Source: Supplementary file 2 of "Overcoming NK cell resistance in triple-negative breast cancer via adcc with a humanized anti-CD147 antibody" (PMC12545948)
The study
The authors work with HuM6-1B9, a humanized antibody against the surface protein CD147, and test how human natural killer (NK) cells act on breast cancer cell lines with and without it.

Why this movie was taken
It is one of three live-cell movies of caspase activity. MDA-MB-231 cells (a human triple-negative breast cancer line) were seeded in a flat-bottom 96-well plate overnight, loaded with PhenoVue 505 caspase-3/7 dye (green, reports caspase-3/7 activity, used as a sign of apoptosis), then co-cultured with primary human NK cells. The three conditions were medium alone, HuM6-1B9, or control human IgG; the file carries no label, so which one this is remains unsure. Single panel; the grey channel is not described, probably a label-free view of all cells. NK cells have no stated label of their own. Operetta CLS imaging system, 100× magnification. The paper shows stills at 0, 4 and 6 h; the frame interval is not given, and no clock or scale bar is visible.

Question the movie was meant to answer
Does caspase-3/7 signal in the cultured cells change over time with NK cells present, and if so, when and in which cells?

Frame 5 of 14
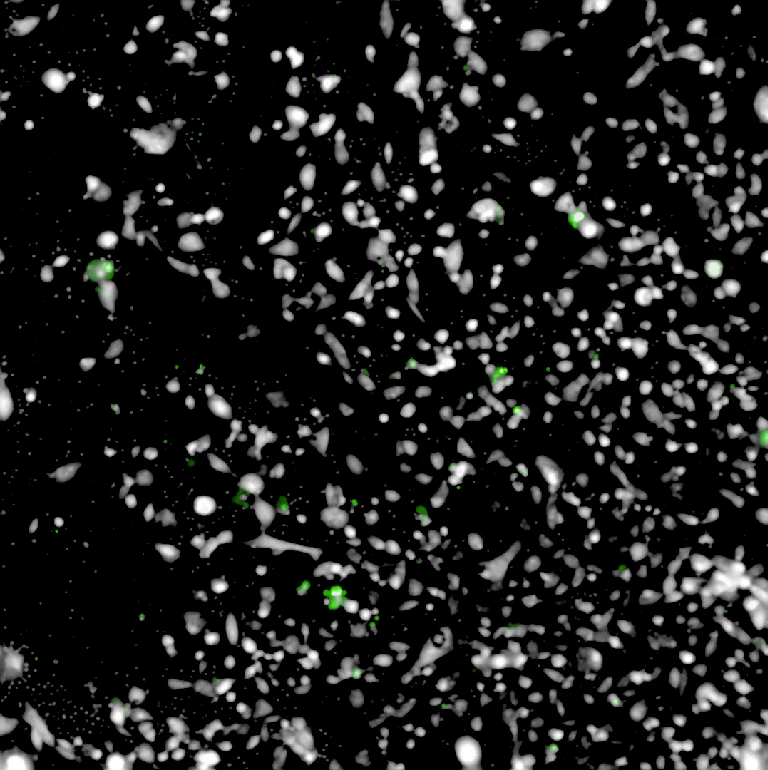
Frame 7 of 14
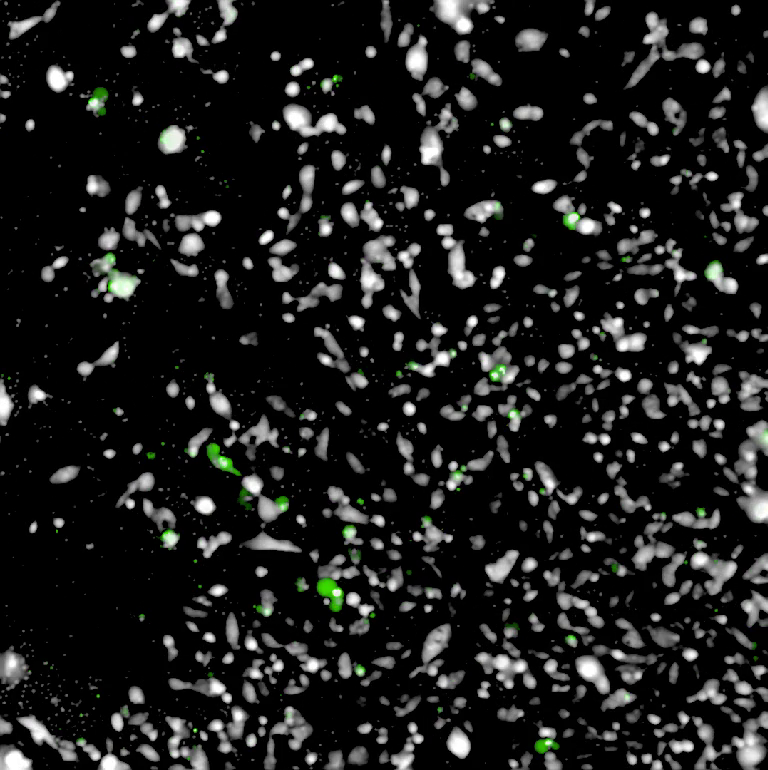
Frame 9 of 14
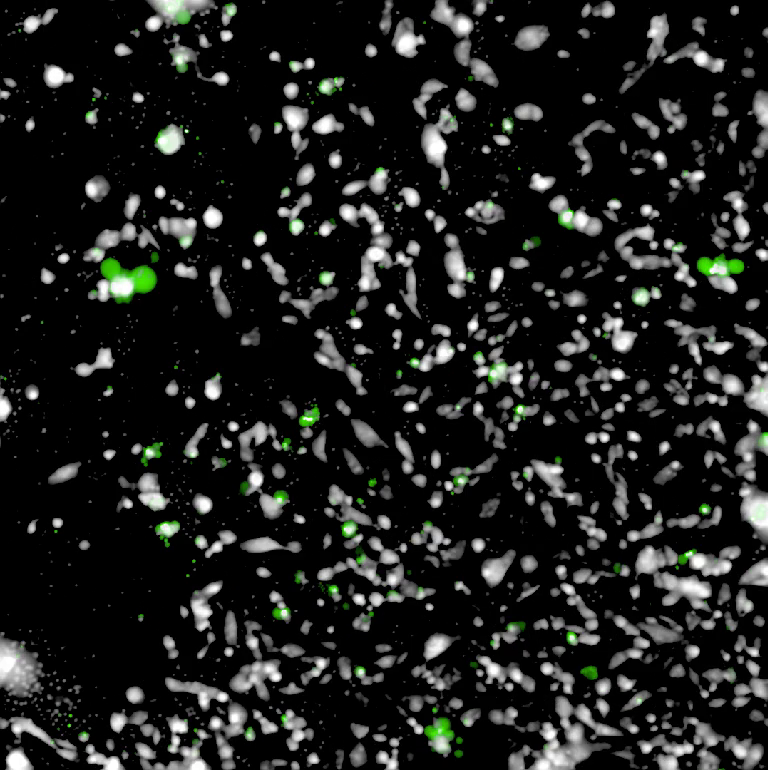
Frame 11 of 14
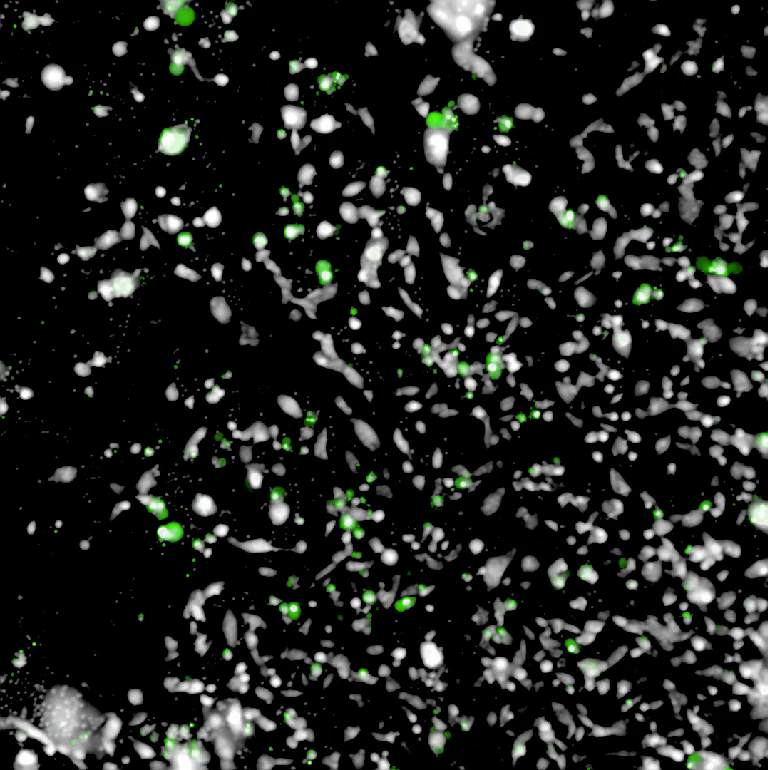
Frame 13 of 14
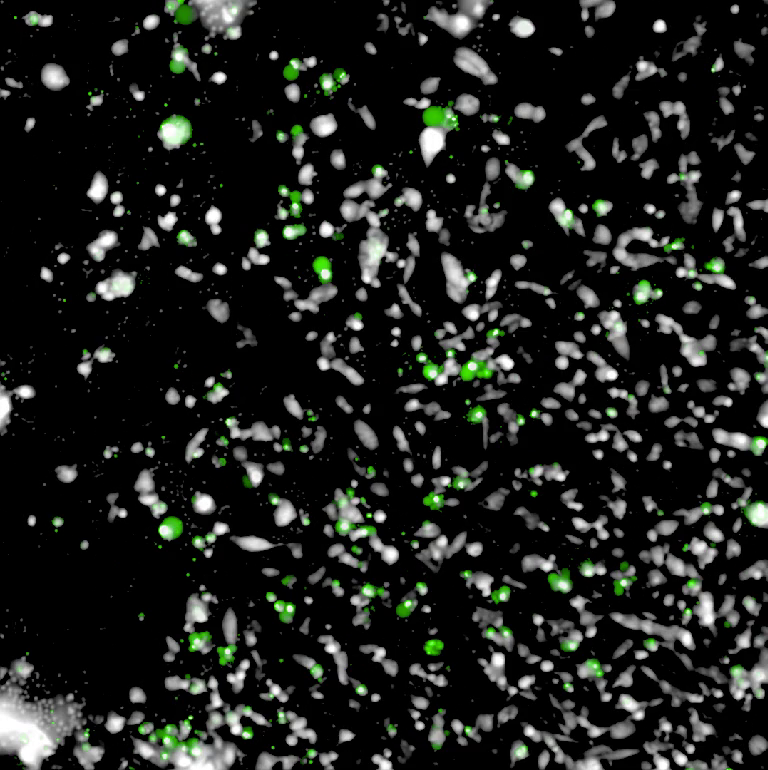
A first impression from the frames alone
Caspase dye signal fills large balloons that look almost empty in the label-free view. The balloons are strongly positive yet add little label-free contrast, while the dense cell body beside them remains. If this dye, like many caspase-3/7 substrates, becomes fluorescent on binding nucleic acid, signal should concentrate in the nucleus. Signal in dilute balloons would then suggest RNA-rich cytosol or nuclear material spilling into swollen blebs, or free cleaved dye. This affects what positive area means: it may measure swelling as much as caspase activity. The dye chemistry is assumed here, and the merge may hide nuclear signal in the bright body.

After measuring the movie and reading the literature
Dying cancer cells blow dye-filled balloons that drain
In five of six balloon-bearing cells followed by eye, smooth balloons full of caspase dye swelled out beside a dying cell in co-culture with natural killer cells and then faded away within about one to two hours; this looks like dilute cell fluid leaking from a late-dying cell, but leakage was not tested and the movie cannot say whether the nucleus was dye-poor.

What is not tested comes first: there is no membrane-integrity dye, chromatin label or unmerged dye channel, so leakage, cytosol and any gasdermin role are inferences.

What is seen is clear. Some caspase-positive cells, cultured with natural killer cells, push out smooth balloons full of dye and nearly invisible in the grey channel. In the two named cells the grey under the dye is about 3 and 1.5 of 255 at frame 9, and the edges are too sharp for glare. One correction: at frame 8 part of the first cell's right balloon still carries grey.

The first reader missed that the balloons drain. I followed six large cases, four here and one in each other movie. In five of six the balloons disappear, in about one to two hours using the half-hour steps of Fig 6B. The sixth was still growing at the end. An automatic tracker agrees in part: 10 of 11 multi-frame tracks that ended in the main movie grew dimmer, one grew brighter, nine were cut off by the movie's end, and one small object in file 3 lasted seven frames. In file 3 that object kept 101 to 91 while a balloon fell from 216 to 91, which argues against bleaching.

The simplest account is late lytic death: dilute cytosol with soluble cleaved dye fills a lifted membrane, then escapes. Of the reader's options free cleaved dye fits best; RNA binding cannot be excluded. I narrowed my own idea of a second, retained pool: a green compact remnant is clear in three of five drained cells, but in the other two the body lost dye as well. An empty nucleus cannot be claimed, because the merge squeezes green wherever grey is bright.

The warning about positive area is partly fair. Balloons made up 18% of green area at frame 9 and 33% in file 3 at frame 8, mostly one cell. But the paper counts green cells over total cells, so its main result is little affected.

Balloons occur in all three movies, so nothing ties them to the antibody. The paper does not describe them in the passages read; Fig 6 and the supplement text do not show draining. Caspase-3-driven ballooning is established (the nearest paper), reported in triple-negative breast cancer lines, and content efflux has been measured with dextrans. What is left is a new setting and readout for a known process, from a handful of cells.

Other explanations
1. RNA-bound dye in RNA-rich cytosol, or nuclear material spilled into blebs (reader's ideas), 10-15% as main cause. Even fill and loss fit a soluble pool; RNA binding cannot be excluded, and no test is possible here.
2. Balloons lifting out of focus, detaching or bursting mechanically without prior pores, about 10%: in-place dimming in A, B, C, D, F argues against detachment; focus is untested.
3. Glare or display artefact, <3% (edge profile).
4. Signal only nuclear, <3% for the balloons. 'Nucleus is empty' is also unproven; bright puncta sit in the bodies of C and E.
5. Separate apoptotic bodies or an overlapping neighbour, about 5%.
6. Dying NK cell rather than tumour cell, about 5% for large cases; NK cells have no label.
7. Antibody-specific effect: not supported; 1 clear cell in each of the other 2 movies.

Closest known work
NEAREST: PMC5216131 (opened): caspase-3 cleaves DFNA5/GSDME, and blebbing progresses to membrane ballooning and secondary necrosis, by time-lapse. Same: ballooning after caspase activation. Differs: macrophages and 293T, no NK cells; no caspase dye in passages read.
PMC7870965 (opened): balloon-like bubbling, LDH release and caspase-3/GSDME cleavage in TNBC cells, MDA-MB-231 among lines tested. Differs: drug, phase contrast.
PMC8720079 (opened): dextran influx and efflux in secondary necrosis, efflux with or without GSDME. Differs: dextrans, L929, anti-Fas.
PMC6123436 (opened): NucView488 gives nuclear caspase signal; different dye.
PMC6092488 (opened): NK-killed HeLa with protein reporters; rounding, shrinkage, blebbing; no draining found.
PMC12697764 (opened, my terms found nothing); title and abstract: secondary necrosis can be independent of GSDME.
LEFT AS NEW: only the setting and the readout, caspase dye filling and leaving balloons in NK co-culture, seen in 5 cells.

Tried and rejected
Two-pool claim (soluble balloon pool plus bound pool) narrowed: 3 of 5 drained cells for it, 2 of 5 (A, C) against. Undoing the merge with additive and screen models fitted neither exactly, so no nucleus-to-balloon ratio is claimed. Body medians in a check include neighbouring unlabelled cells. Automatic counts include small green fragments and 14 of 25 ended tracks are single-frame, so they are not an incidence. PhenoVue 505 chemistry: one search, nothing useful. No statistical test of controls.

